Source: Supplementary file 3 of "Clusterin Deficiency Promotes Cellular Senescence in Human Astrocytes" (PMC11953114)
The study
The authors use siRNA to lower the glycoprotein clusterin (CLU) in two human astrocytic lines, CCF-STTG1 astrocytoma cells (CCF) and SV40-immortalized non-transformed astrocytes (INHA), and compare them with cells given non-targeting siRNA (siNC). They study growth, migration, cell cycle, DNA damage, oxidative stress and mitochondria.

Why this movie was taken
It is one of four time-lapse films made on a CytoSMART Lux2 Duo live imager to follow transfected cultures. The four files probably cover the two lines, each with siNC or siCLU, but the file has no caption and the frames shown carry no label, so which line and which siRNA is seen here is unsure. Single panel, greyscale transmitted light, no fluorescent marker. In reverse transfection, cells are seeded together with the siRNA mix, usually left for 72 h. Frame interval, total duration and scale are not given.

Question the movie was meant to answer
How do the number, division, shape and movement of the cells in this culture change over time?

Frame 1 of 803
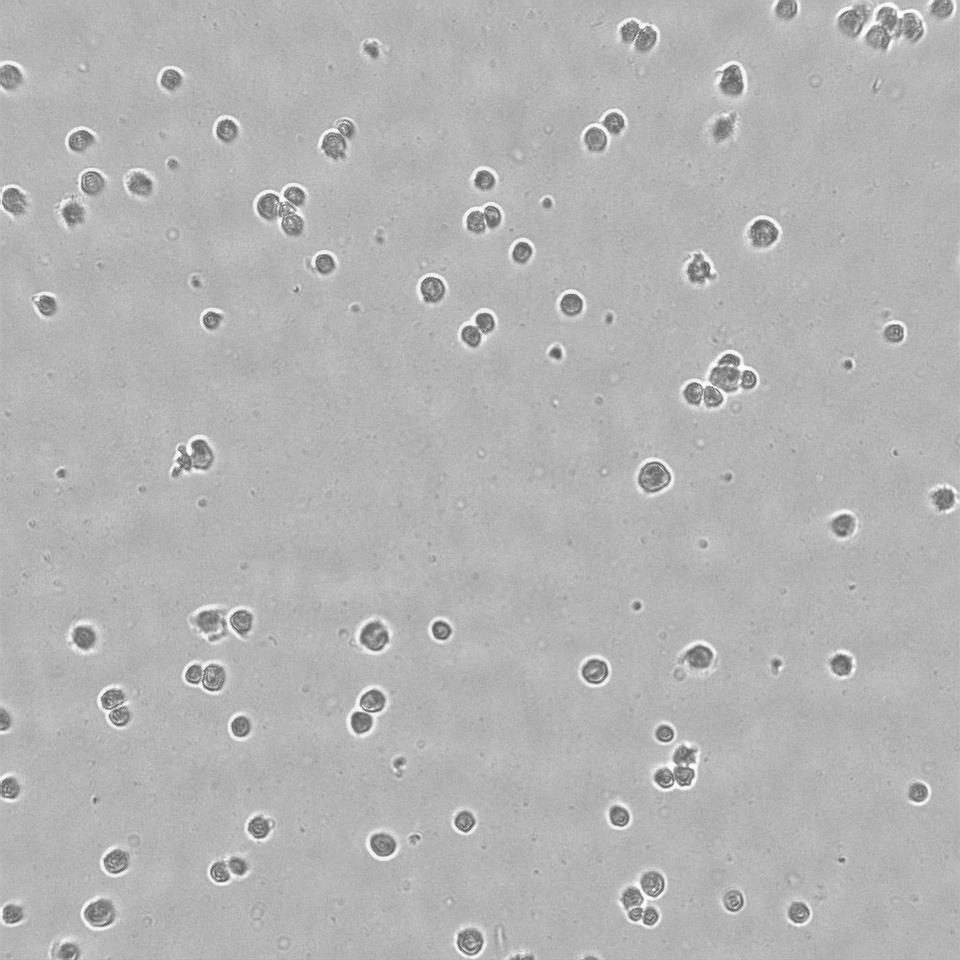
These are human astrocytic cells just after seeding, still round because trypsin-type detachment has stripped their adhesions and cortical actomyosin tension pulls an unattached cell into a sphere. Roughly 80 to 90 cells lie sparsely on the substrate, nearly all without lamellipodia or processes, their round edges ringed by the bright halo thick cells give in transmitted light. Normally, integrins would next engage adsorbed matrix proteins, actin would push the edge outward, and the flattened cells would crawl, then round up again to divide.

Clusterin is a largely secreted chaperone glycoprotein, linked in other work to cell survival and stress resistance. If this is a siCLU culture, the siRNA is only now entering, and existing protein must decay, so early behaviour probably reflects attachment more than clusterin loss; the line and siRNA are unknown.

Several cells sit in pairs or clumps of three to five, probably incompletely dissociated or settled together; one frame cannot show that they are daughters. A few have ragged, blebbed outlines, which could mean first membrane protrusions or damage from detachment and transfection, and the small dark bodies are probably fragments. Cell diameter varies, consistent with mixed cell-cycle stages or ploidy. The open space leaves room for spreading, migration and proliferation.

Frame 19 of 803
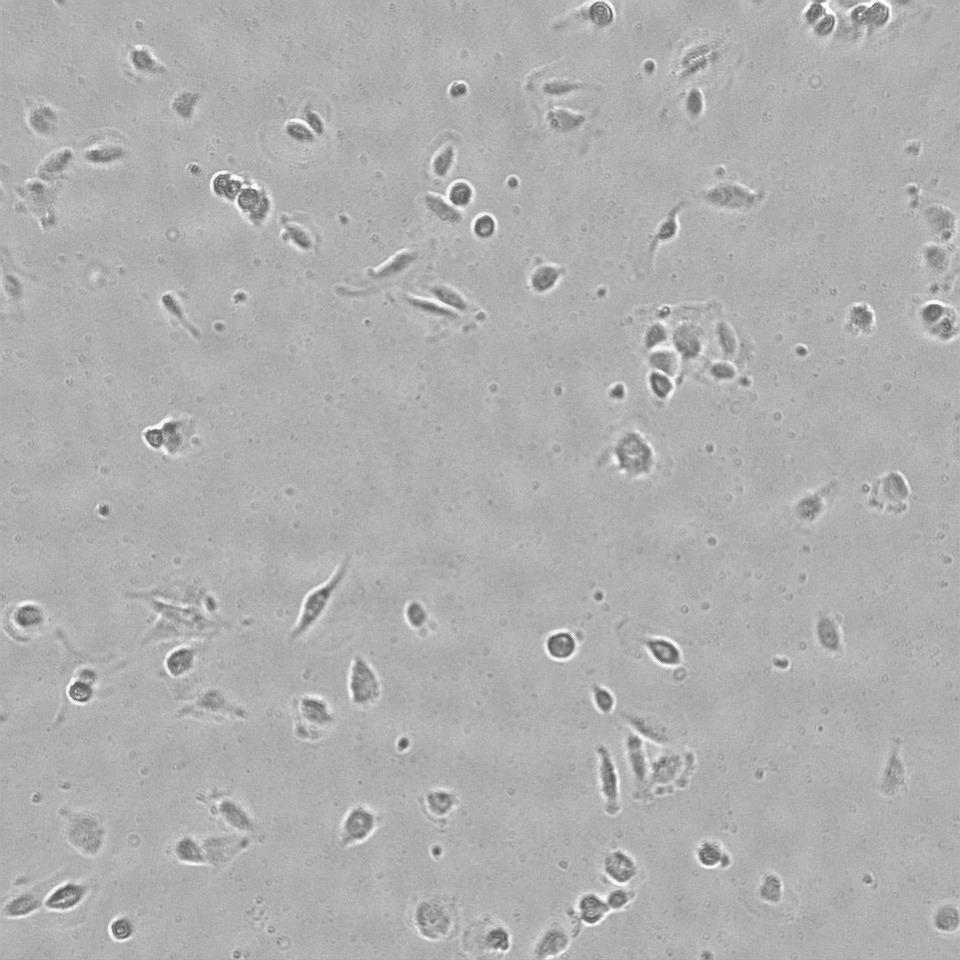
The cells are attaching, spreading and starting to polarise, which shows that most survived seeding. Integrins are probably engaging adsorbed matrix protein while Arp2/3-driven actin pushes the edge out against cortical tension. Spreading starts early and all round the cell: ragged, ruffled skirts appear around some cells within the first few frames, then thin into flat lamellae, and halos fade as cell bodies flatten. Polarity comes later, when many cells become spindle-shaped, triangular or drawn out into long processes, presumably as Rho-driven contraction confines protrusion to the ends.

The ragged cell beside a round neighbour spread among the first, so its outline was protrusion rather than damage. The five-cell clump flattens into a loose island with a shared ruffled margin. Timing is uneven: several cells stay round and bright, probably late attachers or unhealthy cells. I see no clear division, and cell number looks roughly unchanged, so this is recovery rather than growth, and says little yet about clusterin.

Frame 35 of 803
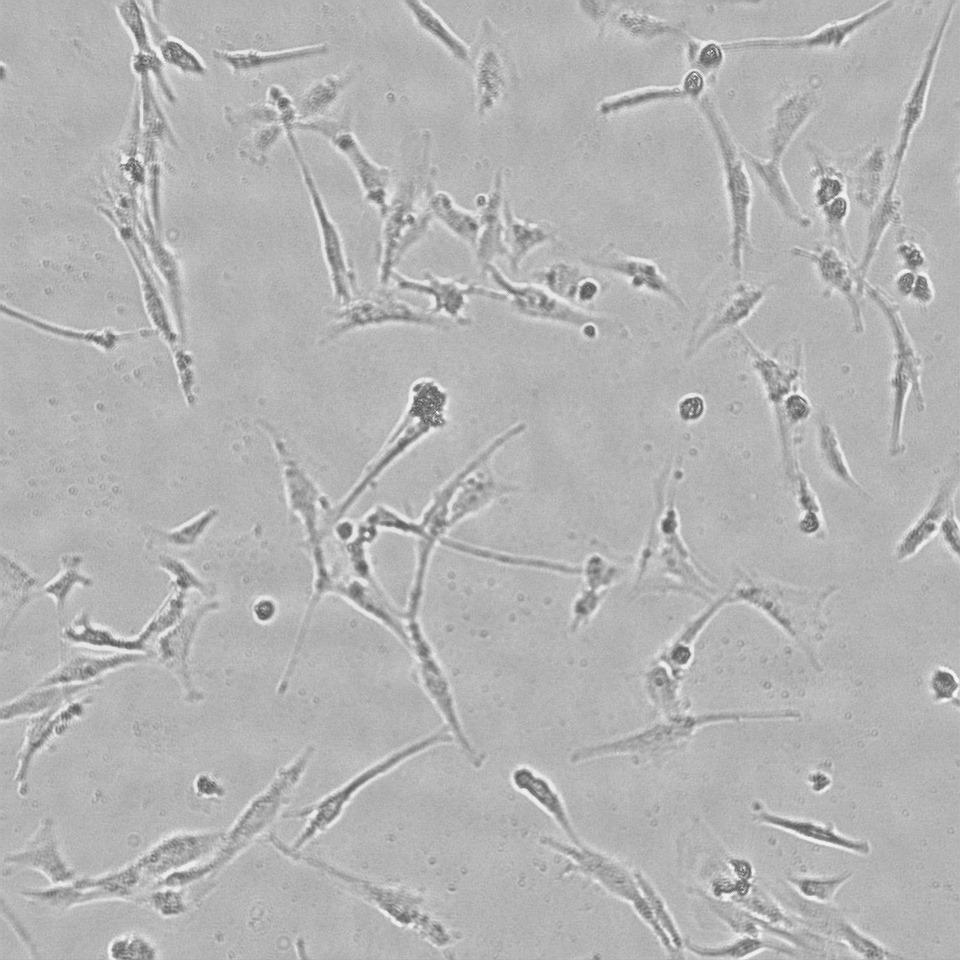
Some spread cells are starting to leave interphase shape, probably for mitosis. A spindle-shaped cell retracts its processes and becomes a smooth sphere over a few frames, and a large flat cell higher up follows slightly later and is still round at frame 30. Cortical actomyosin and osmotic swelling would drive such rounding. The first sphere then breaks into two lobed, blebbing clusters, which could be a turbulent cytokinesis or apoptosis; daughters cannot be followed. Neighbours meanwhile elongate and crawl slowly.

Between frames 30 and 32 the whole population changes at once, too abruptly for continuous migration, so the recording probably skips time or switches field or culture. The cells now seen are long, mostly bipolar, and joined by thin processes into chains and loose networks, among dark, granular, rounded cells that may be dying. They hardly move through frame 35. This shows a well-adhered, elongated state, but neither growth nor a clusterin effect can be read across the break.

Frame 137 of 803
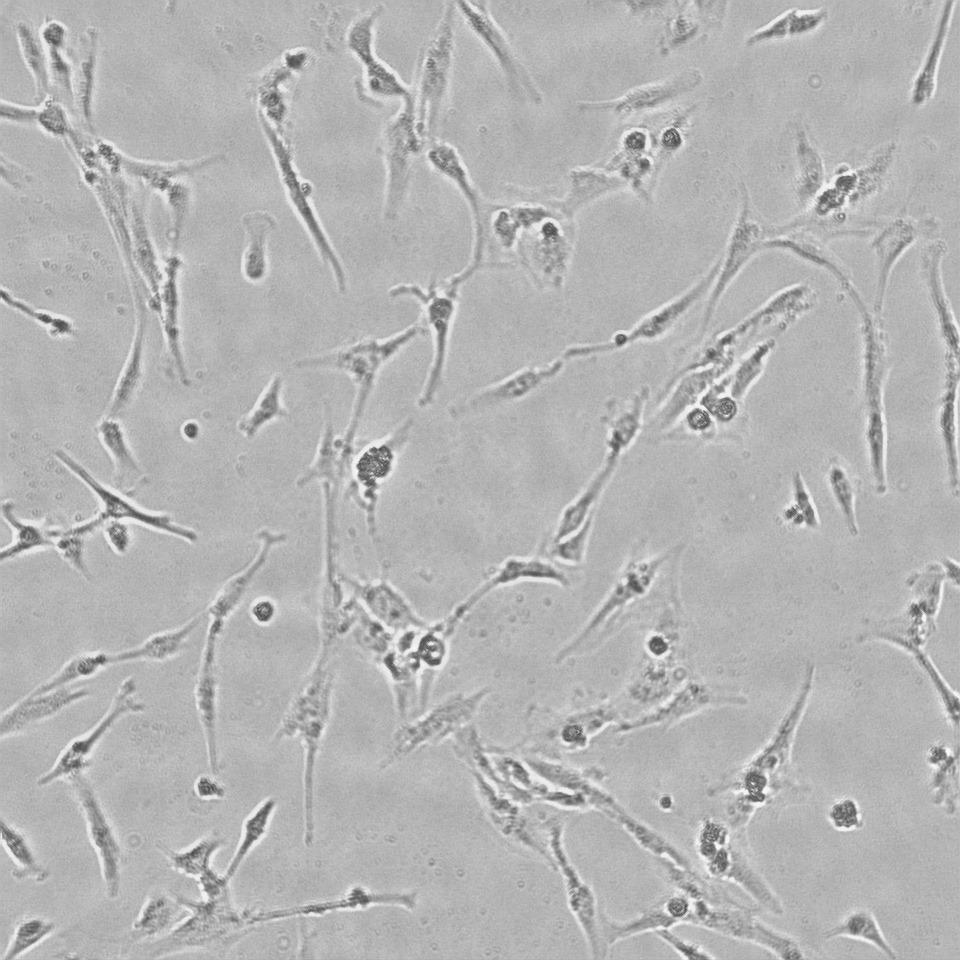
The culture is now both dividing and migrating, so these adherent cells are cycling rather than just surviving. The best example is at the edge of the upper cluster: a cell rounds up by frame 51 and is two equal touching bodies by 55, which re-spread by 69, elongate and pull apart into two spindles still joined by a thin strand at frame 137. A small dark particle stays with them throughout, supporting their identity. Actomyosin rounding, cytokinesis and integrin-based re-spreading would explain this. A spindle in the central network does much the same: it is a sphere on a stalk by 63, lets go of the stalk by 67 and shows touching round bodies at 69, a probable division. Cell number seems modestly higher, though migration across the field edges also contributes.

Meanwhile the central star-shaped network breaks up, partly because that cell rounds out of it and partly as other processes shorten and cells reorient, while new chains reach into the open space, probably through repeated protrusion, brief contact and tail retraction. Some compact dark bodies barely move or change, consistent with dead cells; others ride on living cells, attached or perhaps engulfed. Without a matched control, clusterin's role cannot be judged.

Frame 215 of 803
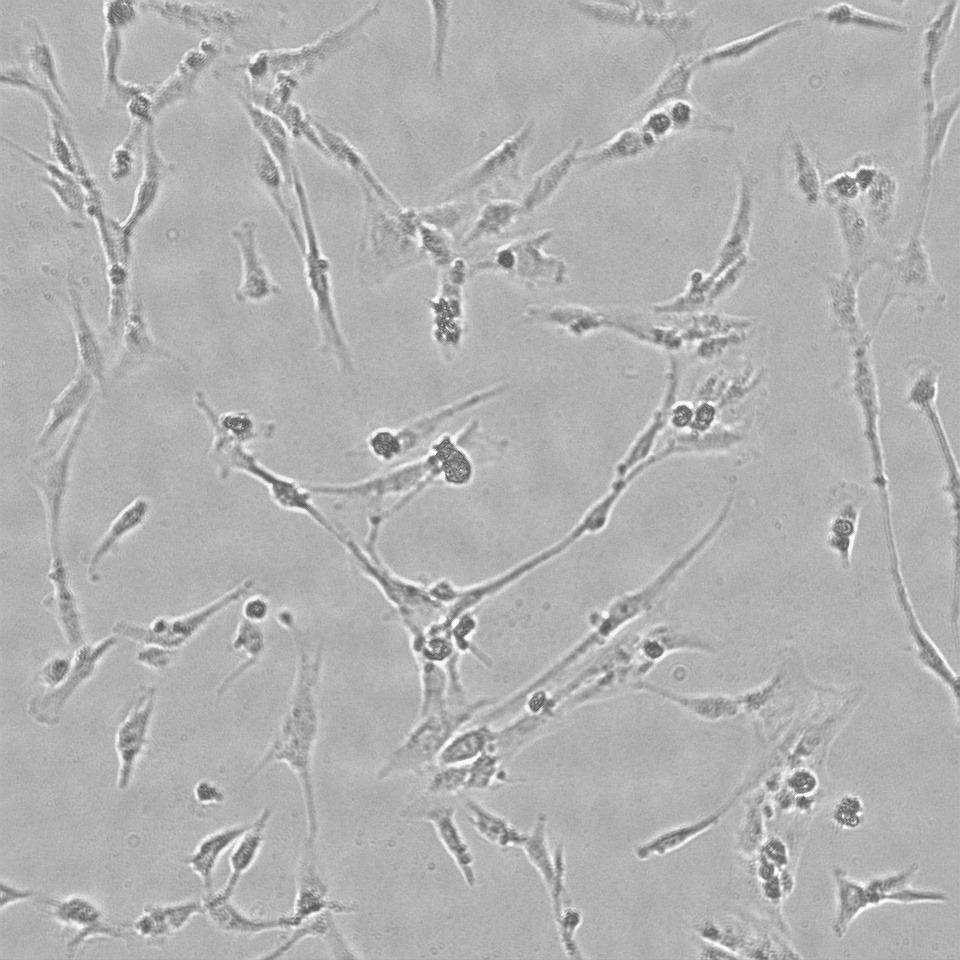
The cells are now pulling themselves into tensioned cords while division and death go on side by side. Near the centre, separate spindles join end to end by frame 163, then thin into a long strand running from the central cluster to the clump above; a second arm forms on the opposite side by frame 202. Actomyosin pulling between anchored ends, plus crawling along neighbours, would explain the straightening.

A cell bridging the upper and central groups loses its upper contact first, by frame 169, and only then rounds, so the link fails before the rounding rather than because of it. The cell is a smooth sphere from 173 to 177, then breaks abruptly into a ragged, blebbed clump at 179 and stays dark and granular. This fits apoptosis, perhaps after failed mitosis, and suggests that at least some dark clumps arise from cells dying here. A process from the upper group reaches the clump by 197 and stays in contact.

Near the lower edge, a cell is a sphere at 195, two touching round bodies by 199 and two elongated cells by 209, a convincing division. A triangular cell in the lower corner rounds by 199, shows two bodies at 203, then re-spreads as a joined pair, probably another. Overall number changes little, so loss and emigration may be offsetting division.

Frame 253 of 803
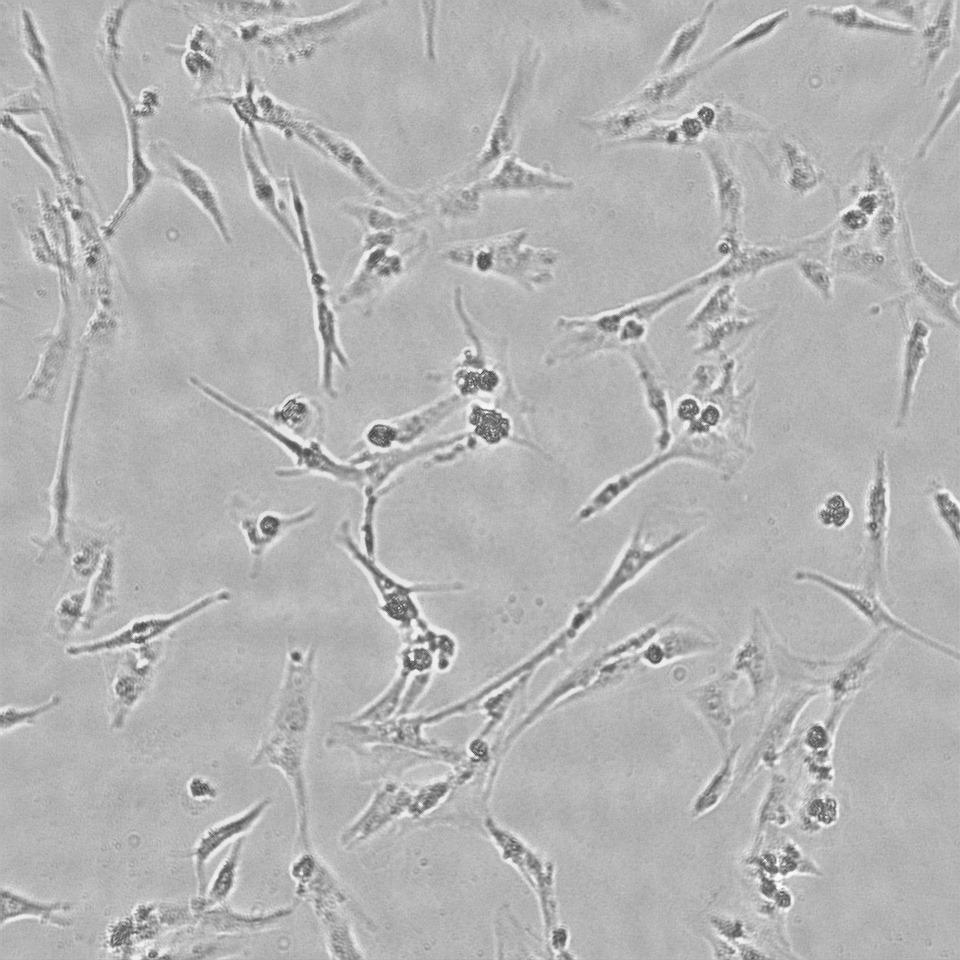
The cords are now failing under their own tension while cells keep dividing. The long arm from the central cluster to the upper clump stays continuous through frame 240, then parts by 247; its outer cell retracts into a blunt spindle, as expected when adhesion gives way and actomyosin recoils. The opposite link breaks into beads by 247, probably membrane pearling in a thinned process, yet a continuous strand spans the gap at 253, so contacts can re-form.

Two probable mitoses follow the same sequence. Near the upper central group and at the free end of the chain to its right, a cell is round at frame 228, paired by 234, and the pair is re-spreading by 240 to 253.

The granular clump left by the dying bridging cell is now probably being carried. At frame 223 a cell in the upper group is still strung to it by a thin process; that contact is gone by 225 as the cell rounds up for the first of these divisions. A pale lamella remains around the clump, extends thin processes by 231 to 235 and brings it to the central clump by 253. A living neighbour under the debris explains this best, although survival of the original cell cannot be excluded. Overall cell number still looks little changed.

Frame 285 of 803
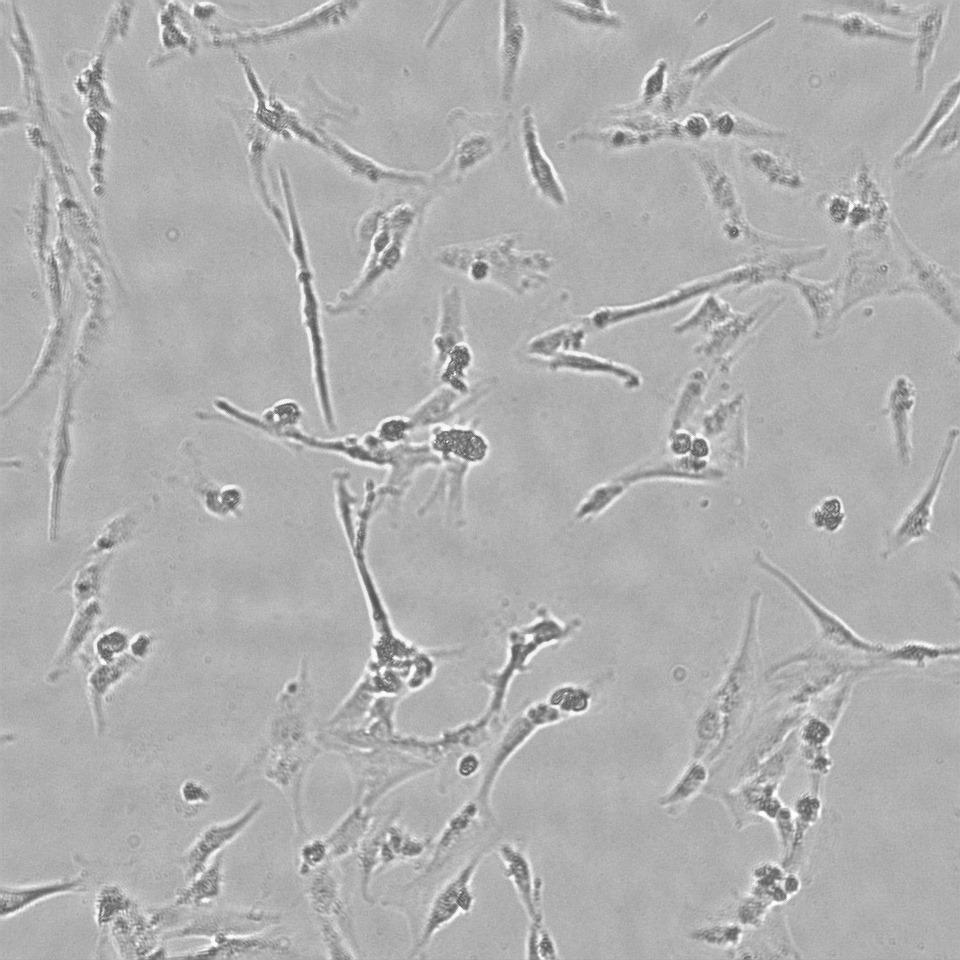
Division and death are both now dismantling the cord network, because a cell that rounds up or dies gives up its part of the tension. The long spindle at the free end of the lower cord narrows its broad front by frame 264, becomes a bulb on a stalk by 269 and a sphere by 273 to 275, while the cord shortens and bends. At 277 a smaller round body touches a second one beside the bulb of its withdrawn tail, and by 285 these are an irregular, re-extending chain with small blebs; this fits mitotic rounding and a probable cleavage, though a dark particle at the junction hides the furrow.

Its neighbour follows the same start to a different end. It rounds beside its dark particle from 263 to 269, then breaks into several lobes at 271 and is dark, granular and lobed from 279 to 285 without re-spreading, which fits apoptosis better than division.

Elsewhere, adhesion failure is the likelier cause. The strand below the central cluster becomes beaded and has apparently parted by 285. A cell bridging two groups to its right lets go of one by 280 and swings toward the other.

The dark central clump elongates while a fan of thin processes spreads beneath it, favouring debris carried on a living cell. Overall number still changes little.

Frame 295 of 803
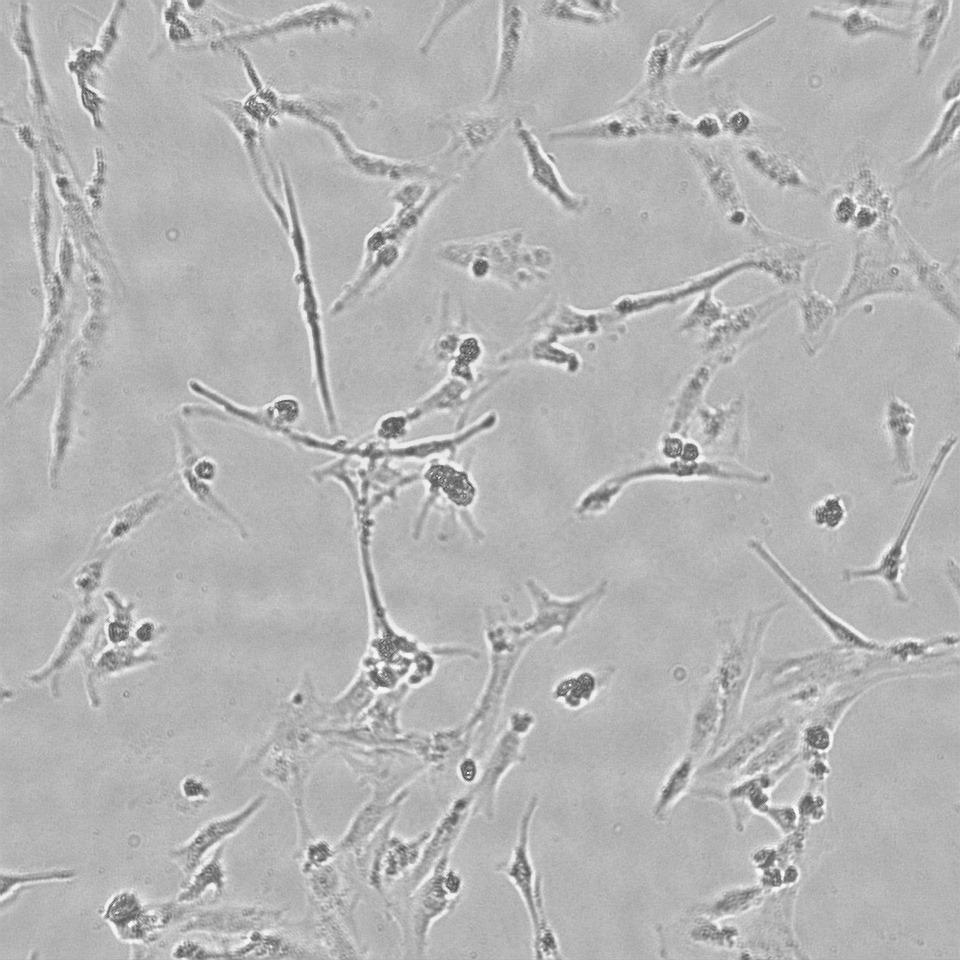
The cord's end cell is recovering from rounding, and this strengthens the case for mitosis. Its blebbed form settles by frame 288 into two lobes, then a flat star-shaped cell joined by a narrow bridge to a broader, elongated body at 295. That fits two daughters re-spreading as adhesions rebuild and cortical tension falls.

The neighbour that broke up does the opposite. Its lobes stay dark and granular while the attached spindle narrows to a neck, then retracts and leaves them alone by 295, as if a living cell had pulled free of a dead partner. The contrast between the two cells, both round only a short while earlier, shows that rounding alone does not predict the outcome.

Tension is being redistributed rather than simply lost. The parted strand below the central cluster rejoins by 292, while a blunt process slides out along the cluster's far side. The hairpin cell nearby shortens sharply between 288 and 292, consistent with adhesion release and actomyosin recoil. Near the lower edge, another cell rounds up, its fate still open.

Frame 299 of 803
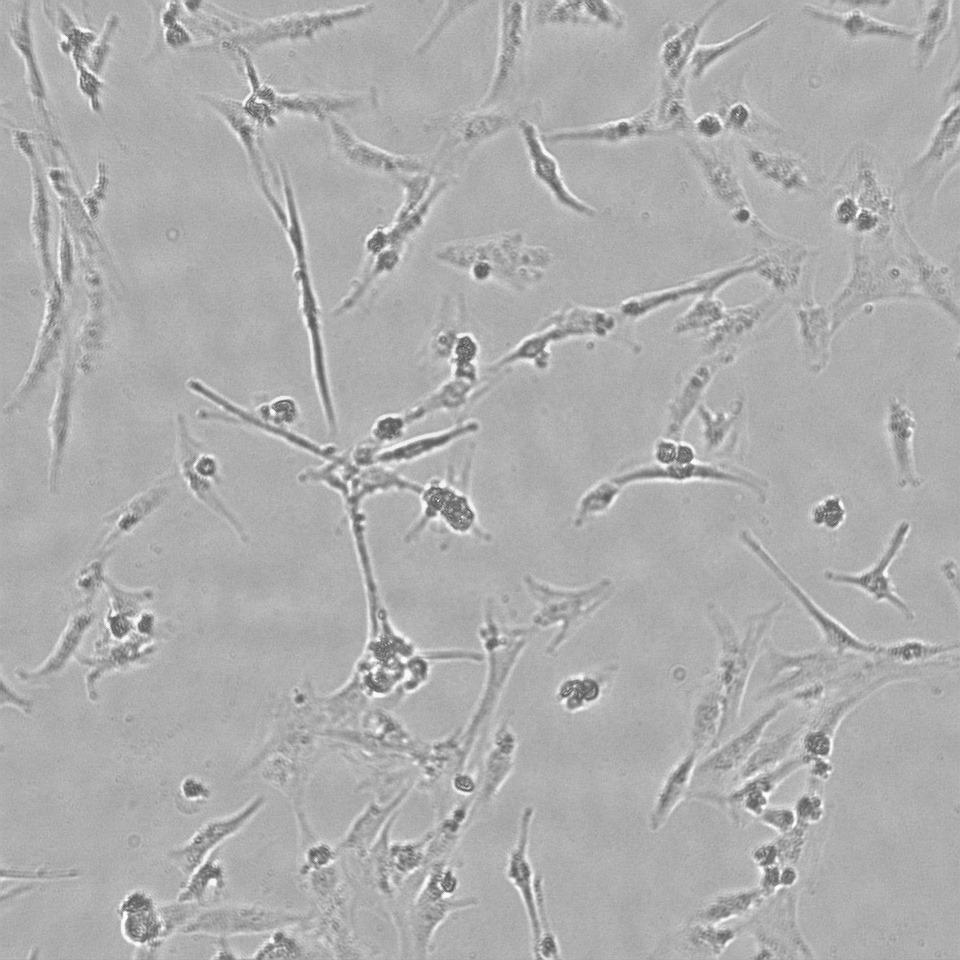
The network is changing by adhesions letting go at some ends while others take hold, with little sign of new division. The cell at the far right, free of the cords, drops its long trailing process in two steps, roughly halving it by frame 296 and shortening it again by 299, and ends as a compact three-armed cell. That fits tail adhesions releasing and actomyosin pulling the rear in.

The arm running from the upper group parts between frames 296 and 299, leaving a separate spindle. Across the central hub, the two arms lose their continuous line and one shortens. Meanwhile the hairpin cell unfolds into a stretched link, probably reconnecting the chain to the central group.

The star-shaped cell's bridge to its elongated partner thins to a faint strand, consistent with daughters separating. The lower-edge rounded cell now shows two unequal lobes, one a dark cap; this may be attached debris rather than cytokinesis.

